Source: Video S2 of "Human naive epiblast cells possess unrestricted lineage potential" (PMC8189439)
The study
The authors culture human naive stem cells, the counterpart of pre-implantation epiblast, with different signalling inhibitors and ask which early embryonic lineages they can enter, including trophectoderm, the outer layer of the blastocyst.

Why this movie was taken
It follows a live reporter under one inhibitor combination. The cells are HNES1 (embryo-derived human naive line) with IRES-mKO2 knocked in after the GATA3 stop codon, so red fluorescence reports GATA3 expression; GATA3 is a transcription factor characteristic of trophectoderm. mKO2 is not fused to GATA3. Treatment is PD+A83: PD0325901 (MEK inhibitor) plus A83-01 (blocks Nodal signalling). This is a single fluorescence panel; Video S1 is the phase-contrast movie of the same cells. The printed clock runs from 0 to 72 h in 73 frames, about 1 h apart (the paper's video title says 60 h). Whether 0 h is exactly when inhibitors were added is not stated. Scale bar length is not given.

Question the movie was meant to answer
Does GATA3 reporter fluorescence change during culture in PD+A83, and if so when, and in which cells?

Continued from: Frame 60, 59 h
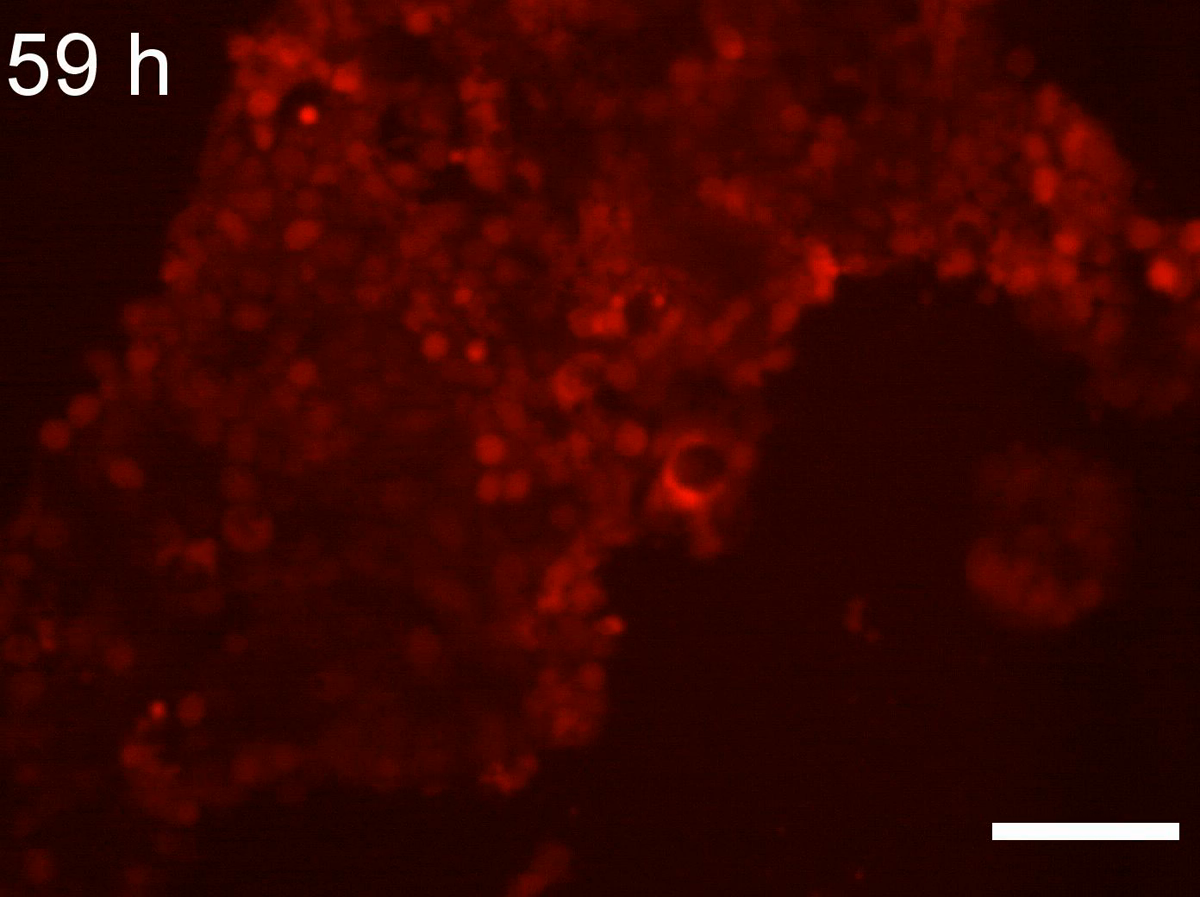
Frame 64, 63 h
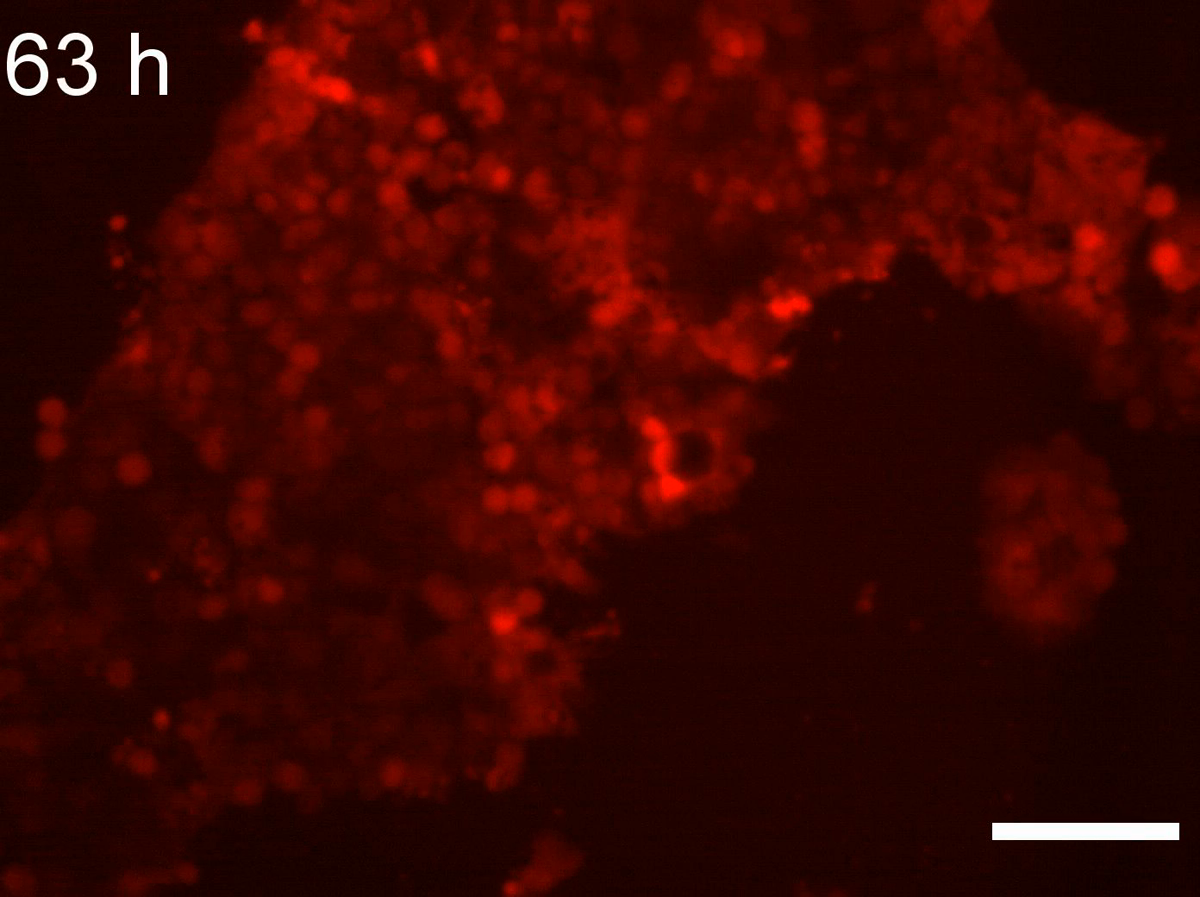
The cells keep raising GATA3 reporter levels while rearranging. The typical part of the sheet gains about 30% in four hours and about nine-tenths of it brightens, without any gain in relative sharpness, which fits continued mKO2 accumulation.

The ring now looks more like a small multicellular cyst. An oval cell beside it approaches, elongates by 62 h and seems to join its wall by 63 h, when the bright side resolves into several lobes; phase contrast shows rounded cells seated around the blister. The lumen changes little, so strong further fluid gain is not evident, and a vacuolated cell with neighbours pressed against it is not excluded. The hole at the upper-left margin narrows around its compact body and is closed by 62 h, with bright cells filling it.

At the upper-right edge, an angular, evenly labelled patch appears by 61 h and the labelled area there grows by nearly a tenth, suggesting cells pulled or spreading outward, although in phase contrast they are crowded and full of vesicles. The lower bay margin instead retracts, losing about a fifth of its labelled area and leaving thin strands, with many cells rounding and fragmenting along it. Contraction and local death, rather than smooth epithelial spreading, dominate that side. Small fragments outside the left margin are probably dying expressers.

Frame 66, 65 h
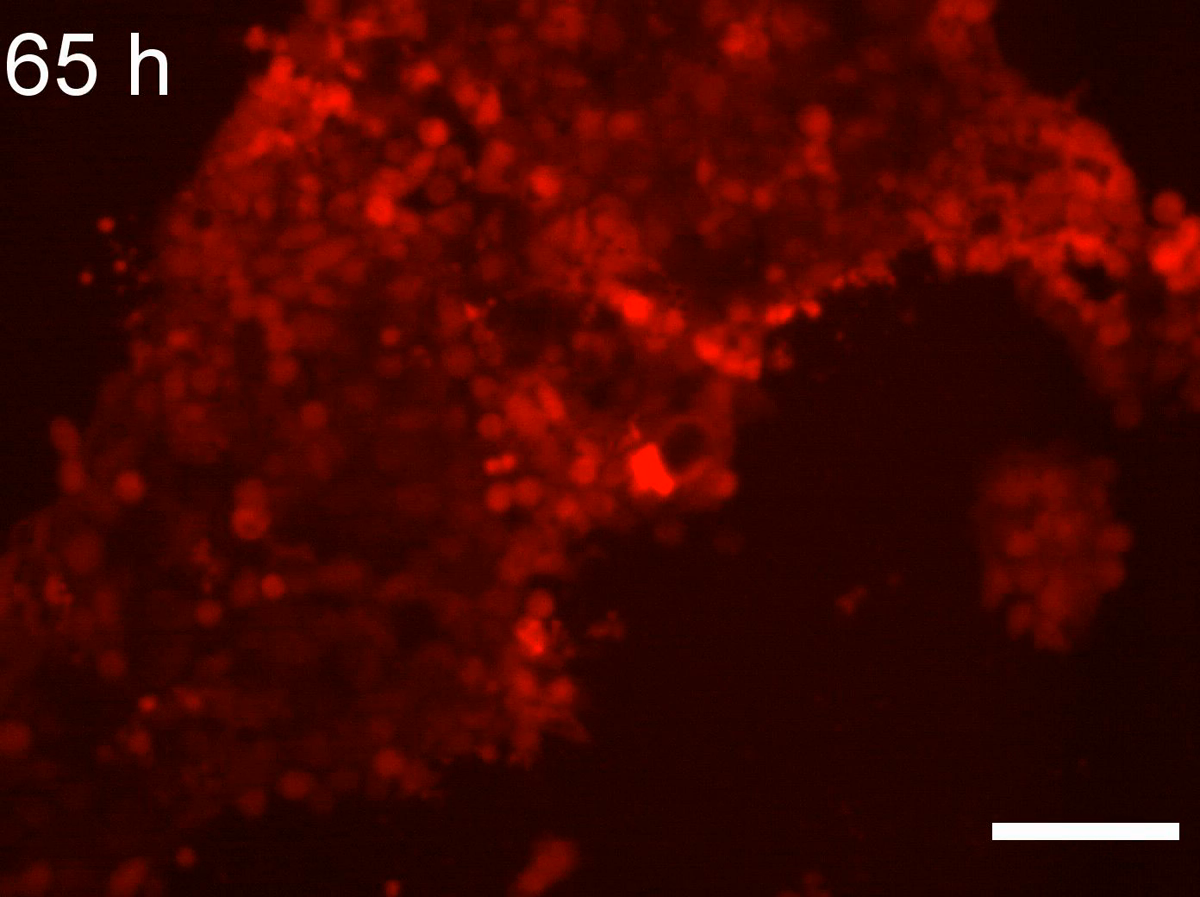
The cells continue to raise their GATA3 reporter unevenly, by about 16% in two hours for a typical part of the sheet, with the clearest gains along the upper-right sheet and the upper bay margin. Some of this may be mKO2 being concentrated as cells contract or pile up, rather than new transcription.

The cyst-like ring reorganises: by 65 h the lobes of its bright wall condense into one compact, very bright body, while the rest persists as a thin rim around a dark centre that is enlarged slightly at most. The lobes recorded at 63 h may therefore have been one contracting cell, which weakens the multicellular-cyst reading. Phase contrast still shows an intact round blister at 65 h.

The angular patch at the upper right rounds off and its labelled area shrinks, and gaps open within and below it, so that spreading was not stable. Contracting cells pulling apart would explain this without fluid pumping.

Nearby in the sheet, a rounded expresser shrinks and brightens at 64 h, then appears as two small bodies at 65 h. In phase contrast it condenses into a small, dense, highly refractile remnant, so it is most likely apoptotic rather than dividing.

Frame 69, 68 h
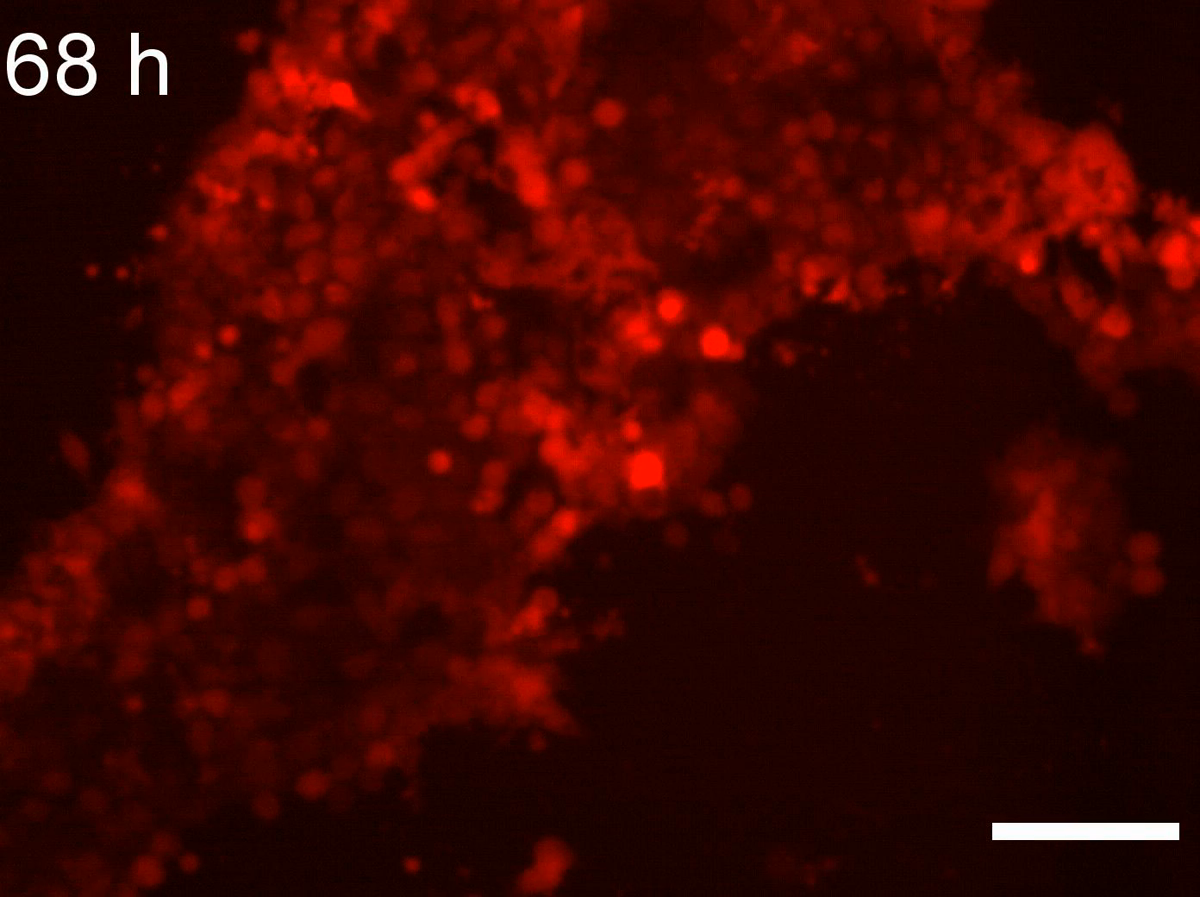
The cells remain strongly GATA3-expressing, but this interval is dominated by remodelling rather than a further sheet-wide rise: half of the sheet brightens, a quarter dims, and the typical change is only a few per cent. The ring's dark centre, present since about 50 h, is gone by 66 h, while its very bright body persists and rounds up by 68 h. In phase contrast the blister vanishes in the same hour and crowded, vesicle-filled cells occupy its place. A small cyst that burst or a collapsing vacuole could each do this. No stable cavity formed here.

Along the upper bay margin, the bright band breaks up and two compact, bright round cells stand out by 68 h. Rounding concentrates mKO2, so these may be mitotic or dying cells rather than stronger expressers. Farther up the sheet, a dark area widens from 67 h between elongated bright cells. Phase contrast shows flat cells occupying at least part of it, so it is not simply a fluid space: thin, weakly reporting cells lie beside contracted bright ones.

The separate colony narrows around a brighter core and becomes angular, while two of several round cells that lined its side remain by 68 h, suggesting contraction or shedding. The remnant of the dying cell noted at 65 h is now a single round, drifting body.

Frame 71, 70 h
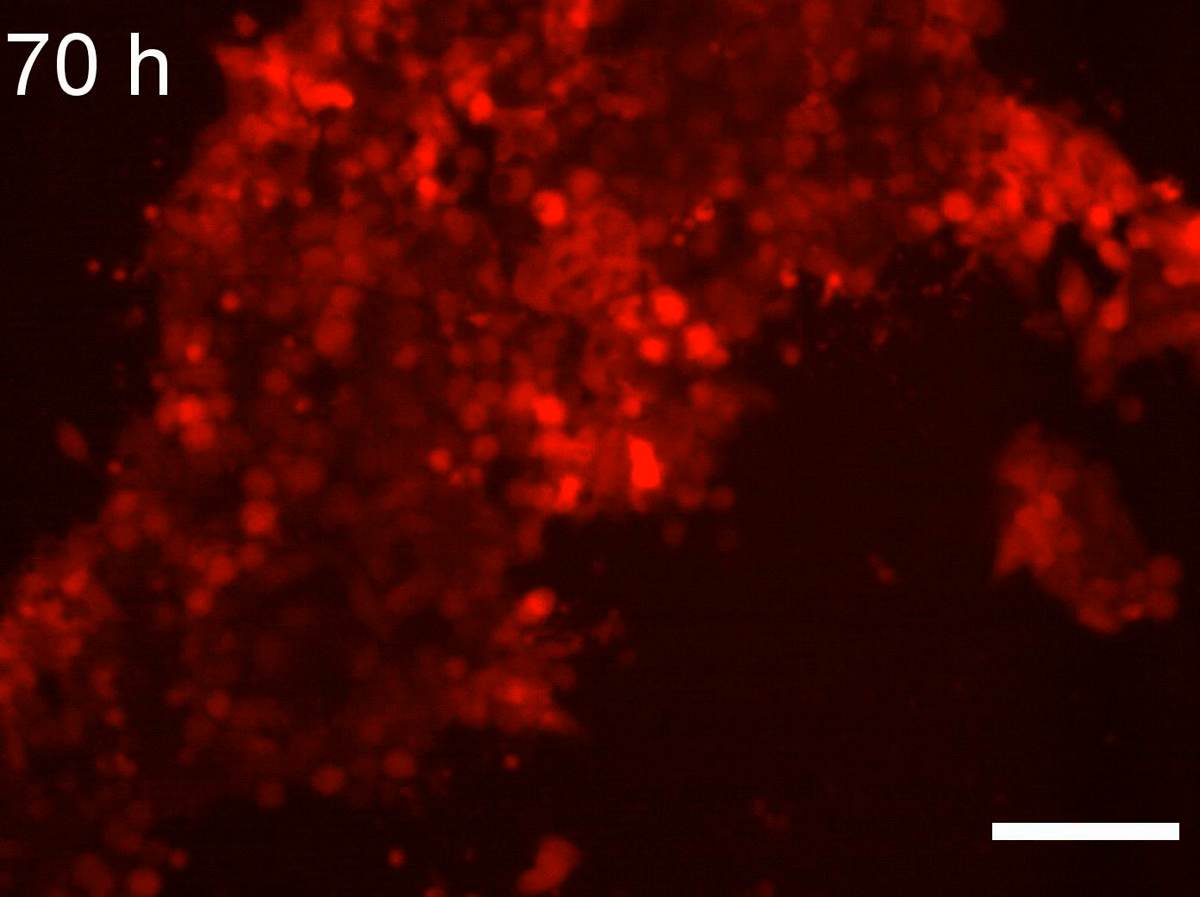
The cells are raising GATA3 reporter again while changing shape: the typical part of the sheet gains about 12% from 68 to 70 h, with most areas brightening and a minority dimming. Some of the local gain is mKO2 being concentrated by contraction. Deep in the sheet above the bay, loose strands draw together by 70 h into a smooth-edged, evenly labelled patch with a mottled interior. Phase contrast shows these cells packed with vesicles inside a smooth border, so the mottling is probably vesicles excluding mKO2 rather than cell boundaries.

Farther up, one of the elongated cells beside the dark area shortens by 69 h and becomes round by 70 h, while flat, dim cells still occupy much of that area. At the bay margin, the two round bright cells persist and a third stands out from 69 h. Division or a neighbour rounding could explain this. The former ring's bright body becomes elongated and angular, which fits a living, shape-changing cell better than one shrinking in apoptosis.

The separate colony now extends around the two round cells recorded at 68 h, weakening the shedding interpretation. The upper-left margin also pushes outward at 70 h as a thin, clear-edged sheet in phase contrast, probably local spreading.

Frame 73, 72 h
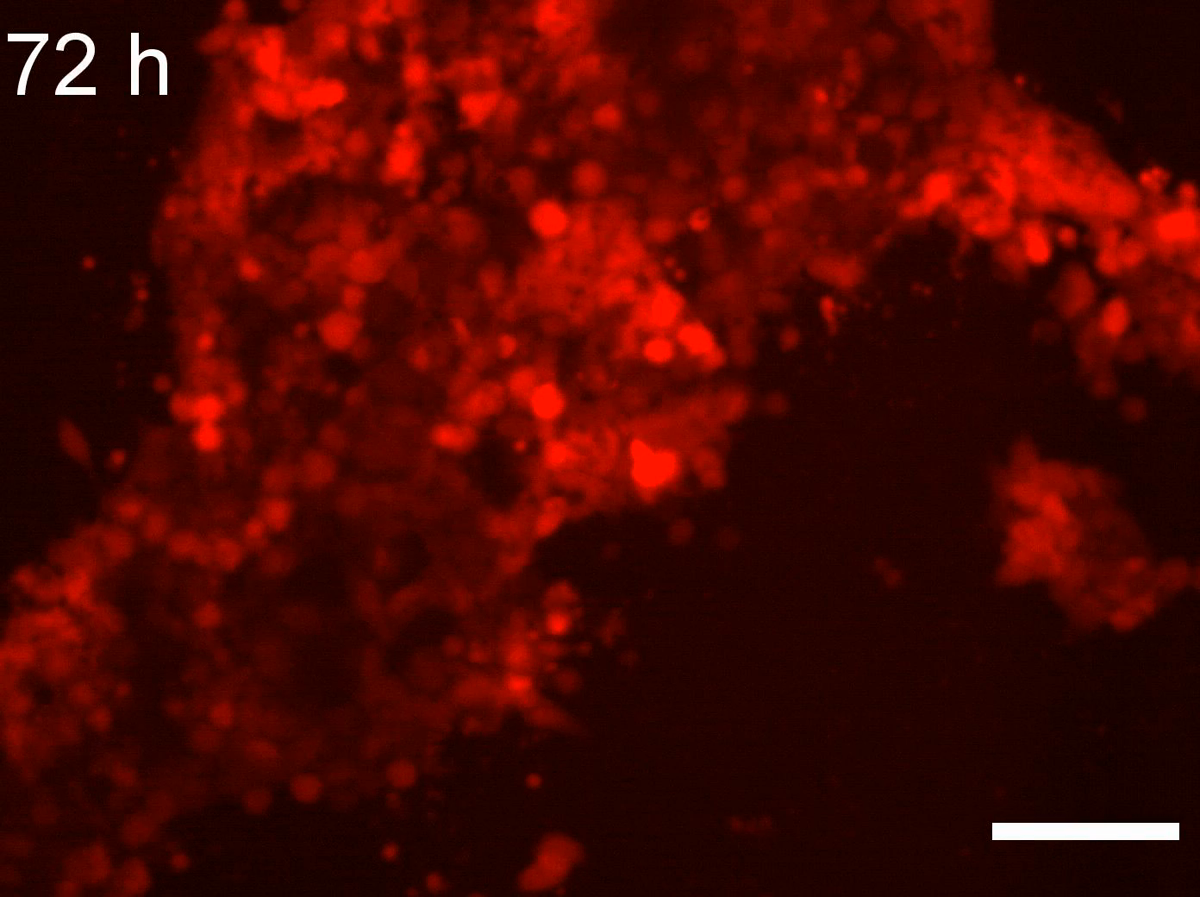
The cells are still gaining GATA3 reporter at the end of the recording, by about 14% between 70 and 72 h in a typical part of the sheet, and they continue to reshape as groups. At the upper right, distinct cells merge into a bright band by 72 h. Phase contrast shows a dense, piled-up mass with rounded cells and fragments, and its brightest parts reach the display limit, so this is contraction and crowding rather than a smooth new epithelium. The upper-left margin does become straight and thin-edged, which fits cells there spreading or tightening along a free edge. The mottled patch above the bay brightens but loses its outline by 72 h, so its earlier edge was not a lasting boundary.

Near the former ring's bright cell, which broadens, a dark gap widens without a bright rim. In phase contrast it is a bare hole, so cells are pulling apart. A bright cell at the lower bay margin breaks into small bodies, probably dying.

Overall, GATA3 reporter appeared in scattered cells after about 23 h, partly at a colony's rim, then spread through almost all of the colony sheet visible in phase contrast and was still rising at 72 h. Dim patches remain in the colony that started late. This supports delayed, asynchronous entry into a trophectoderm-like programme under PD+A83. Without other markers or a control in this movie, neither full identity nor the inhibitors' causal role is proven here.

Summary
Human naive stem cells resemble the pluripotent epiblast of the blastocyst. Here PD0325901 blocks MEK/ERK signalling and A83-01 blocks Nodal signalling, while mKO2 reports expression of the GATA3 locus with a lag. The usual maintenance medium already contains PD0325901 (PMC9845734), so the new influences are probably loss of Nodal signalling and of that medium's other supports. The cells showed no resolvable reporter at 0, 9 or 18 h. Faint expressers appeared at about 23–24 h along the rim of one colony, and by 32–36 h several groups were persistent, while a neighbouring large colony stayed near background until about 45 h. Individual expressers became widely visible at 40–45 h, as cells began to round up. By 54 h most of the sheet was positive. It brightened strongly to 65 h, paused to 68 h, and rose again to 72 h, a further gain of about 30% after 65 h. Late on, local rounding, retraction, probable death and piling-up accompanied this rise. Several dark spaces were tears in the sheet or weakly reporting cells. One ring was a blister that swelled from about 50 h and vanished between 65 and 66 h, so no stable cavity was shown. The delay probably reflects slow weakening of the naive network or build-up of activators such as YAP, neither of which this movie measures.

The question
Yes: GATA3 reporter fluorescence rises from background to strong, widespread expression. The blank frames at 0–18 h, weak rim cells at 27 h, persistent groups at 36 h, individual cells at 45 h and broad, still rising expression at 54–72 h show this. It begins in scattered cells, differs by many hours between colonies, and finally covers almost all of the colony sheet seen in the matching phase-contrast movie, including a separate small colony. Thin, elongated cells around the colonies, probably feeders, stay negative. The movie answers the change clearly, but timing and cell identity only partly. Reporter lag, weak early signal and the unstated time of inhibitor addition blur onset. Without an untreated control or other markers here, it cannot prove that the inhibitors caused the change or that these cells are trophectoderm.

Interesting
1. Colonies and neighbouring cells sharing the same medium differ strongly. One large colony led at its rim from 23–27 h; the colony beside it lagged by more than 15 h and was still the dimmer at 72 h. I am confident of the difference, but not its cause, since rounding also concentrates mKO2. In related cultures nuclear YAP accompanies GATA3 (PMC9845734), and in human embryos GATA3 begins with or without polarity but is stronger in polarised cells (PMC8514238). Tracking cells with a constitutive nuclear label, plus YAP and polarity staining, would test an edge effect.

2. The ring's lumen roughly doubled between 50 and 60 h, then disappeared within about an hour. Phase contrast shows a smooth blister among vacuolated cells, so fluid gain is likely, but whether it lay between cells or inside one is unclear. Confocal imaging with membrane, ZO-1 and apical markers, plus inhibition of Na⁺/K⁺-ATPase, would separate a cyst from a vacuole.

3. The separate colony grew from about two cells on its own, began to report GATA3 at about 42–45 h, and later contracted and brightened. Colony contact with the main sheet therefore seems unnecessary, with fairly good confidence, although thin feeder-like cells lie between them. Isolated micropatterned colonies could test whether colony size, density or edge sets the timing.

